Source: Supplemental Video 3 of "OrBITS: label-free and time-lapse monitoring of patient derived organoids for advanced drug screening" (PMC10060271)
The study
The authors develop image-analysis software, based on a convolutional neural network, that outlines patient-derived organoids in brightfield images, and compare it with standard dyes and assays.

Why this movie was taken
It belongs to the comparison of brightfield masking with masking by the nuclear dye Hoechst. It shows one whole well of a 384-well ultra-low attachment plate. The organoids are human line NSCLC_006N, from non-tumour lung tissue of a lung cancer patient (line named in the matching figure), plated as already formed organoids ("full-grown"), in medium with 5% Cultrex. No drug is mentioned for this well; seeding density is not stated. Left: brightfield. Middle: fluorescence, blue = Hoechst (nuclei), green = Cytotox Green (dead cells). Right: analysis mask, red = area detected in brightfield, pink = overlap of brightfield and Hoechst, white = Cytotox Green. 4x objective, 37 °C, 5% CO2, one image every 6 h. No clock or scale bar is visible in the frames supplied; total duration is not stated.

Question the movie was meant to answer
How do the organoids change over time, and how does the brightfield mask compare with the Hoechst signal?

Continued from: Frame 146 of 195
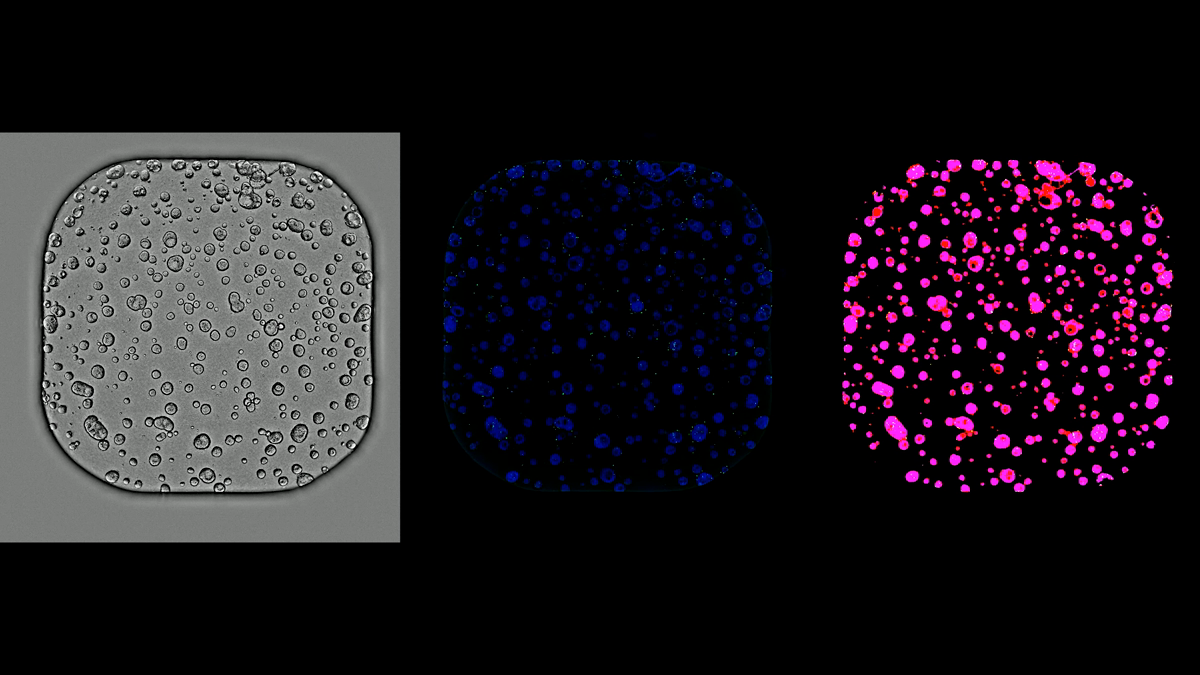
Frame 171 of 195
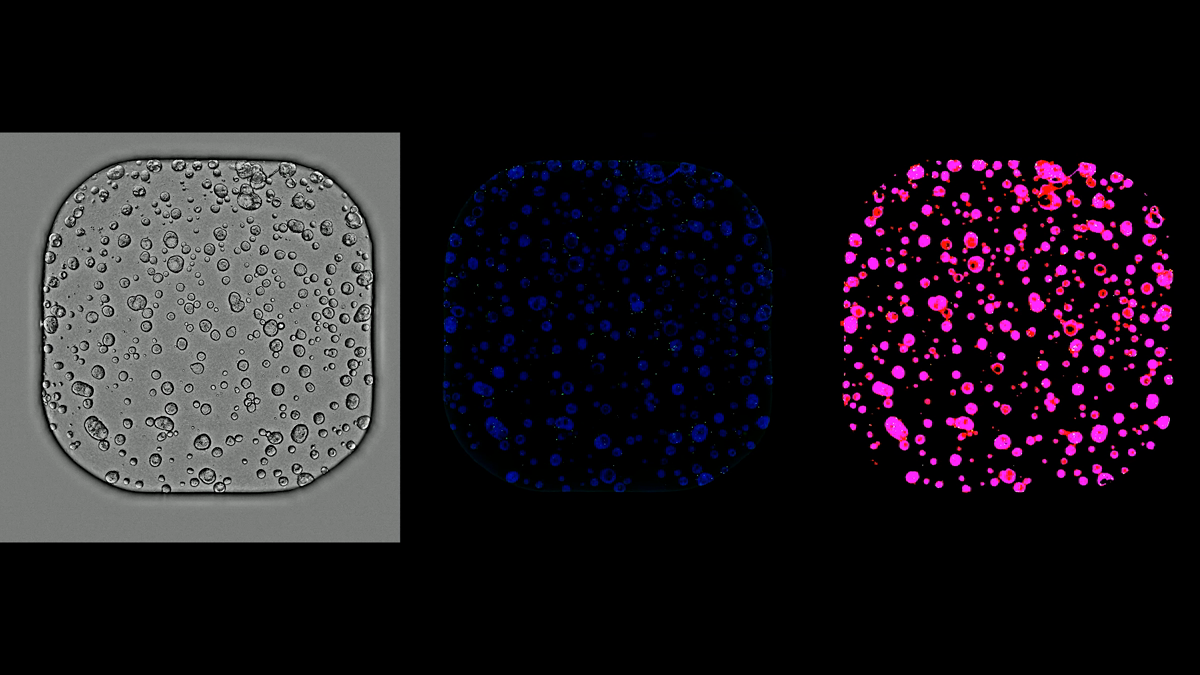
The epithelium is maintained, with filled organoids showing no net growth over 30 h, while more organoids become hollow. Those with a clearly darker Hoechst centre rise from about 12 to 17 of some 70 large, round ones. In a pair in the upper middle of the well, both centres keep losing Hoechst relative to their rims and areas rise slightly, by up to about a tenth. A small ring-shaped organoid to their left gains about a third in area. The mask gap opens and closes in each, so the trend lies in the Hoechst rings and the brightfield outlines, not in the gaps. In the upper cluster, too, the gap shrinks and reopens while the large cavity stays plain in both channels.

Gradual hollowing fits a fluid-filled lumen whose wall is becoming thinner over the centre. In other airway epithelia, ion transport draws in water and can do this; cell rearrangement could contribute. Overall Hoechst brightness is steady, so general fading does not explain the dark centres. Cytotox Green stays sparse and does not fill these centres, giving no support for hollowing by mass cell death, although degraded DNA would escape detection.

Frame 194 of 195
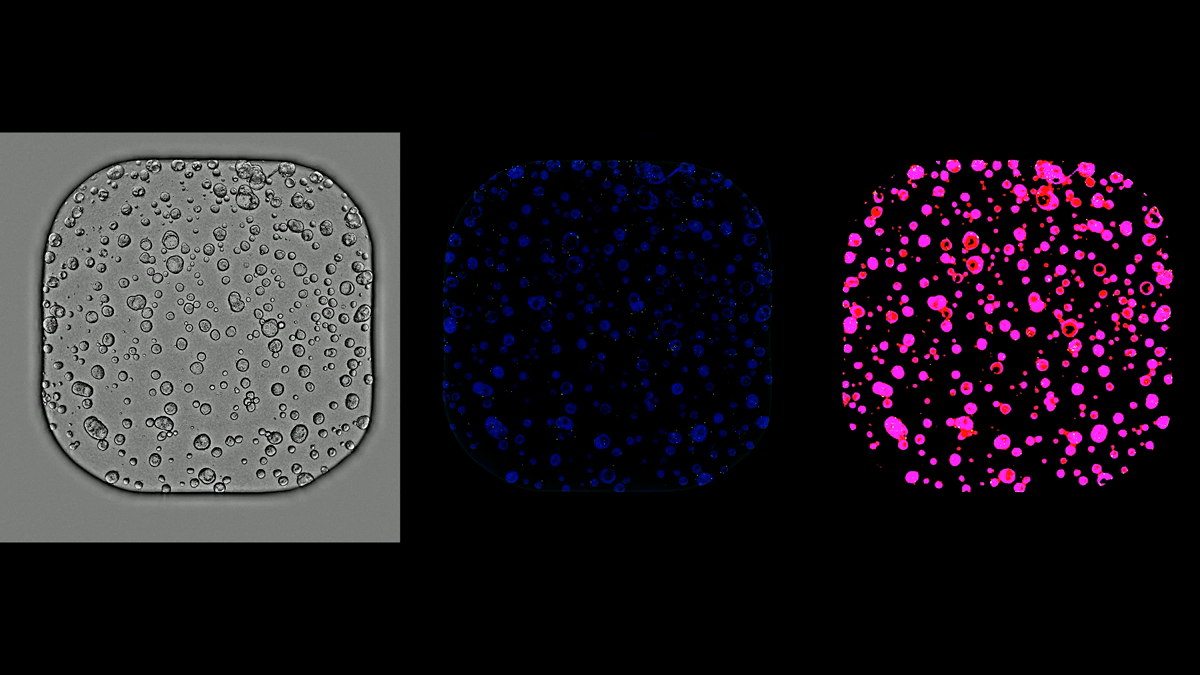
A few hollow organoids swell visibly while the filled epithelium around them persists with almost no growth. In the upper middle of the well, one of the pair gains about a fifth in area over this last day, its Hoechst centre becomes nearly empty and a lasting mask gap opens. The other gains about a fifth as well. The organoid near the side wall, the first whose lumen I saw inflate, also enlarges by about a fifth after long standing still, and its filled-in mask opens into a ring again.

Growth of the outline together with loss of central nuclei strengthens the lumen interpretation: fluid is probably collecting inside while the cell layer stretches and thins, leaving too few nuclei and then too little brightfield contrast to detect. Cell rearrangement may help, and focus could exaggerate the gaps but would not enlarge these organoids and spare their neighbours. The change is not universal: most organoids remain filled.

Cytotox Green stays sparse and does not fill the new centres, so mass membrane failure is not evident. Both masks can therefore underestimate the area of hollow, living organoids.

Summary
These non-tumour lung organoids are epithelial groups that, without an adhesive substrate, depend on cell-cell adhesion and dilute basement-membrane proteins. Each image is held for five frames, so the 195 frames contain 39 time points; at 6 h each, they span 228 h, about 9.5 days.

At frame 1 the tissue is small pieces and loose heaps with scattered dead cells. In the first 78 h (to frame 66) heaps contract and fuse into smooth bodies, probably through cadherin adhesion and actomyosin tension, as airway organoids floating in little matrix do (PMC8097322), and single organoids enlarge. Hoechst spreads through most of them, mainly by dye uptake in the first day or so.

Growth then slows: single organoids gain about 16% in area over frames 41 to 66, 7% over 66 to 91, and 1 to 2% over 111 to 131. Slow fusion continues. Cytotox Green points fall from about 430 at frame 66 to 160 at frame 116 and 65 at the end.

Hollow centres appear in a few organoids early, one inflating abruptly between frames 56 and 66, and become commoner from about frame 111. Hollow organoids keep swelling to the end while filled ones nearly stop.

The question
Partly answered. The organoids survive, fuse, grow and sometimes hollow, without widespread membrane failure. Total brightfield area rises about 57% from first to last image, and separate objects fall from about 400 to 280, through merging and loss of tiny bodies.

The masks disagree most at frame 1, where Hoechst overlaps about a fifth of the brightfield area. Overlap reaches about 55% at frame 21 and two thirds at frame 66, then stays there, so the early gain cannot be read as growth. Away from the edges, the unstained share falls from about 70% at frame 1 to 10% at frame 66 and climbs back to 20% by the end, with hollow centres a major contributor; some small bodies also stay unstained. Brightfield loses some centres too, so both can underestimate hollow organoids. A fluorescing strand gives false Hoechst signal until it vanishes between frames 111 and 116. This is one well, without cell counts or replicates.

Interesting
1. Hollowing goes with swelling. Of round organoids followed from frame 66 to the last image, those that end hollow gain about 27% in area, those that stay filled about 3% (10 and 12 organoids). This favours fluid-driven lumens over bleaching or focus. Confidence is fairly high in lumens, low in mechanism. Confocal imaging of F-actin, ZO-1 and nuclei would show lumens; forskolin and CFTR inhibition would test ion-driven filling, since lumen size in nasal organoids depends on CFTR (PMC7349680).

2. Fusion may seed lumens. One upper middle group closes around a gap by frame 31, keeps two dark centres, and later holds one large cavity. Trapped space, lumens arising inside the pieces, or both could explain this. Confidence is low. Mixing differently labelled organoids and imaging a polarity marker such as podocalyxin would separate them.

3. Some small bodies stay poorly stained although neighbours stain well (frames 66 to 194). In other tissues, ABCG2 efflux keeps Hoechst low in certain progenitors; too few nuclei, debris or thresholding could explain it too. Confidence in efflux is low. Adding an ABCG2 inhibitor, then fixing and staining for DNA, ABCG2 and KRT5, would test it.

4. Cytotox Green fades while its organoids survive (mainly frames 66 to 116). Plating damage may be followed by DNA degradation or engulfment by neighbours. Confidence is high in the decline, low in its cause, since dye could bleach. Re-adding dye and tracking labelled dying cells with cleaved caspase-3 staining would test this.

